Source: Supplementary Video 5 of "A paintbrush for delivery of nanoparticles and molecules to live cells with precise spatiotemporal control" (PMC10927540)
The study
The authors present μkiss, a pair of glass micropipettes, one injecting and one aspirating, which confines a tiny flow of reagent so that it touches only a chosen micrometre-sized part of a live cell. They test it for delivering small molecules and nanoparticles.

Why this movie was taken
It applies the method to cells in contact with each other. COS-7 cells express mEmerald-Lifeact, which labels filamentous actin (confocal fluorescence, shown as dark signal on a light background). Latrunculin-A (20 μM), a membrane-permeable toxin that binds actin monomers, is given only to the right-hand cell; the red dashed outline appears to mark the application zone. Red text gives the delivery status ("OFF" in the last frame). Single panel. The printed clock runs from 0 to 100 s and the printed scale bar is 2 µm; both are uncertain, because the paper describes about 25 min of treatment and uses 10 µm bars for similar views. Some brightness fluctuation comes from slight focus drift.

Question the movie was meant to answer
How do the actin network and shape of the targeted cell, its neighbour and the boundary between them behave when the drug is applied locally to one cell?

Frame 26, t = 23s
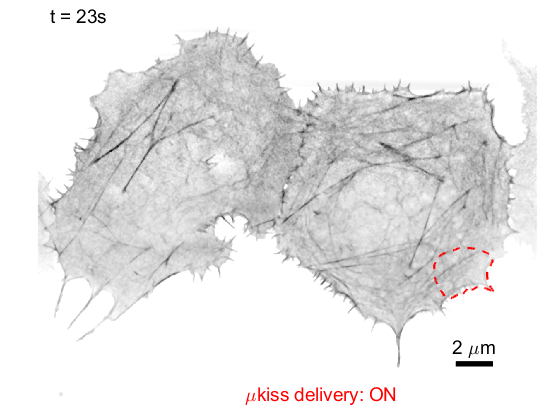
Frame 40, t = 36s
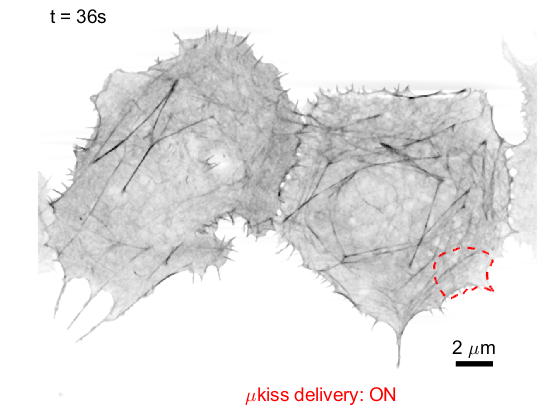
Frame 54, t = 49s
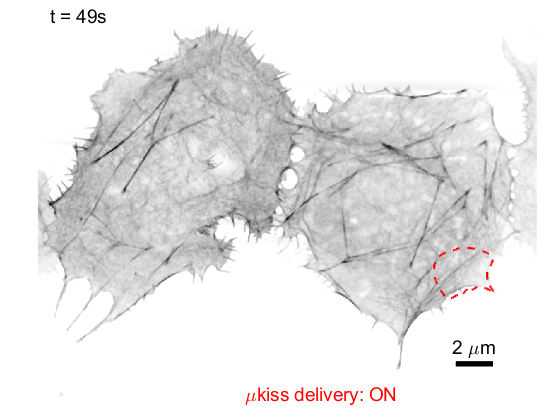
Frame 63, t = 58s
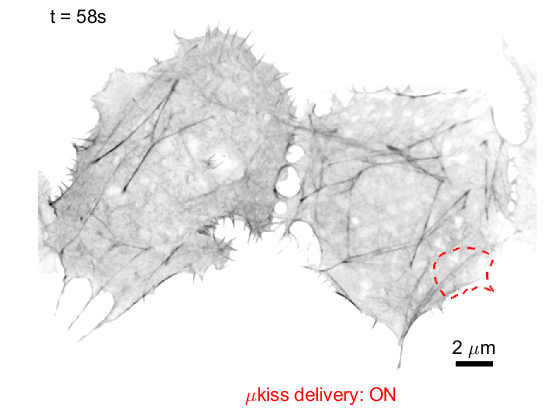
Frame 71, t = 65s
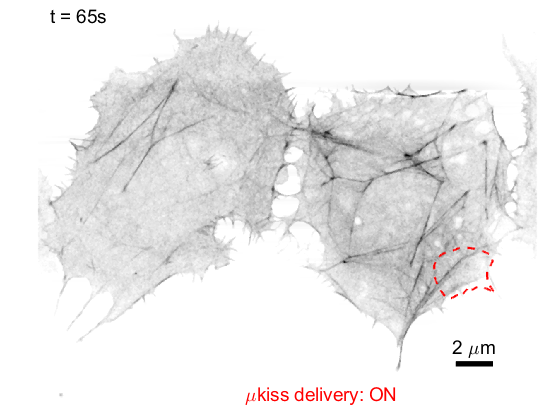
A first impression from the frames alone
The far contact opens before the directly dosed corner withdraws. Frames: holes grow in the contact from about 43 s and the edge below it becomes a deep notch by about 49-52 s, on the opposite side of the cell from the application zone; the dosed corner begins to pull back only from about 55 s and gives way at 76-84 s, although its rim actin was among the first to weaken. Inference: the site of mechanical failure is set by local tension or adhesion geometry, and not by where the drug enters. Local delivery would then reveal the weakest loaded site in a cell. Flow pressing on the treated corner could also hold it in place.

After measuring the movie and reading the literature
Far contact opens before drugged corner slips
In one cell given an actin-dissolving drug at one corner, holes appeared in the contact on the opposite side roughly ten frames before the outline of the drugged corner first slipped, but why, and whether other cells do the same, is untested.

The tests that would decide the cause, moving the dose, bathing the cells in drug, or switching off a drug-free flow, are not in this material. What follows is one cell, one movie and one OFF event.

A COS-7 cell between two neighbours receives latrunculin-A at its lower right corner. The first reader said the far left contact opens before the dosed corner withdraws. In one sense this is right. Cell-free area in the left contact is zero at first and rises steadily from frames 43-47; the notch below creeps from about 36-40 and tears at 54-56. The outline of the dosed corner first steps at 54-60 and collapses at 86-90. Hole onset therefore leads by roughly ten frames.

Several measurements cut against a clean order. By area, the corner rises slightly from frame 27, after a refocus, and its fraction of final change runs close to that of the holes: 25% at 54-63 against 63-66, and 50% at 87 against 85. At one threshold the corner's first step coincides with the notch tear. The far seam already had a pore in frame 1. The near contact, also gapped from the start, enlarged only at 61-63, so just 1 of 2 contacts preceded the corner. The claim that dosed rim actin weakened first is partly a focus effect: an untreated rim drops too, and the excess loss is shared by target rims away from the dose.

Delivery turns OFF at frame 87, and the corner tip moves from 36.5 to 51.5 px between 86 and 88. The first reader named 'corner stays only while flow is on' as a refuter. It is partly met: the left notch does not accelerate then, but the far holes do, and the corner had slipped earlier with flow on.

A plausible account is that the drug acts cell-wide, residual bundles contract, and weak or loaded places open first, perhaps with flow delaying the corner. Tension, adhesion and drug distribution were never measured; this is inference, at about 45%.

The source paper already shows the far gap and its kymograph, states that retraction runs normal to cell-cell boundaries in line with boundary forces, and maps final area loss, including much at the dosed corner. Left as new are the relative timings and the coincidence with OFF. In isolated Schwann cells, local latrunculin or cytochalasin collapses the dosed process and spares the other end, a contrast but not a matched control.

Verdict: hole onset before corner slip is seen in one cell; that tension, not drug entry, sets the site is untested, and flow is an open confound.

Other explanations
1. Pipette flow or proximity holds the dosed corner. Needed test (drug-free flow switched off, or repeated OFF events) cannot be run here. For: tip 36.5 to 51.5 px over frames 86-88 with OFF at 87; corner area rate 18-24 px/frame before, 63-72 across the switch, while the left notch slows from about 45 to 20-30. Against: corner slipped at about 54-62 with flow ON; far-contact holes also sped up (55-59 to 88-110 px/frame), so a cell-wide step or focus change may contribute; n = 1 switch. About 35% that flow adds materially, 15% as sole cause.
2. Far contact was merely pre-perforated. For: pore at frame 1. Against: near contact also had gaps at frame 1 and opened later. About 15%.
3. Apparent order depends on how opening is measured: round holes on a zero background are detected sooner than slow recession of a thin edge. For: area fractions near-tied, corner area rising from frame 27. Against: edge tracking at two thresholds places the first clear corner step at 54-60, after the holes are visible; the frame-27 rise follows the refocus. About 25%.
4. Drug leaked to the far contact first. Against: target left-end actin still 0.97 of baseline at 27-34, then 0.87 of that at 54-60; neighbour keeps its fibres. About 5%.
5. Holes are a focus or display artefact. Against: sharp persistent rims, similar onset at three thresholds, visible in Fig. 5c,d. Below 3%.
These overlap and do not sum to one.

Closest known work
Nearest: PMC10927540 (the source, opened): same cell, far-boundary rupture and force reading already reported. Left as new: the timing against the dosed corner and near contact, and the coincidence of the corner's collapse with OFF, in one cell.
PMC3522601 (opened in part): latrunculin A or cytochalasin D micropipette gradient at the leading process of isolated Schwann cells; the dosed process begins collapsing within 15 min and the trailing process is unaffected. Same: local actin drug at one end. Differs: no cell contact, other cell type, dosed end fails first.
PMC13370384 (opened in part): moderate myosin inhibition reduces rupture of MDCK contacts under stretch. Differs: no latrunculin, no local dose.
O'Connell, Warner and Wang 2001 (paired-pipette cytochalasin D, NRK cells): known only from the referee's remark, not opened.
PMC3832373: search abstract only, latrunculin A opens tight junctions; not local.

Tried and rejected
My earlier statement that the order survives all thresholds is withdrawn: it holds for hole onset against corner edge position, not for area fractions. Drift is too small to matter. Right-contact area at the 0.35 threshold was set aside as focus-driven (baseline SD 156 px). Early rim loss not taken at face value because of frames 24-26. The gain-boosted corner view washed out and was replaced by a normalised montage. Corner acceleration at OFF was compared with other sites and is not fully corner-specific. Not run: focus measurement around frames 86-88. Not possible: other dose sites, bath drug, drug-free flow, blebbistatin. Ten searches found no report of distant-contact failure under subcellular latrunculin; search covers titles and abstracts only.

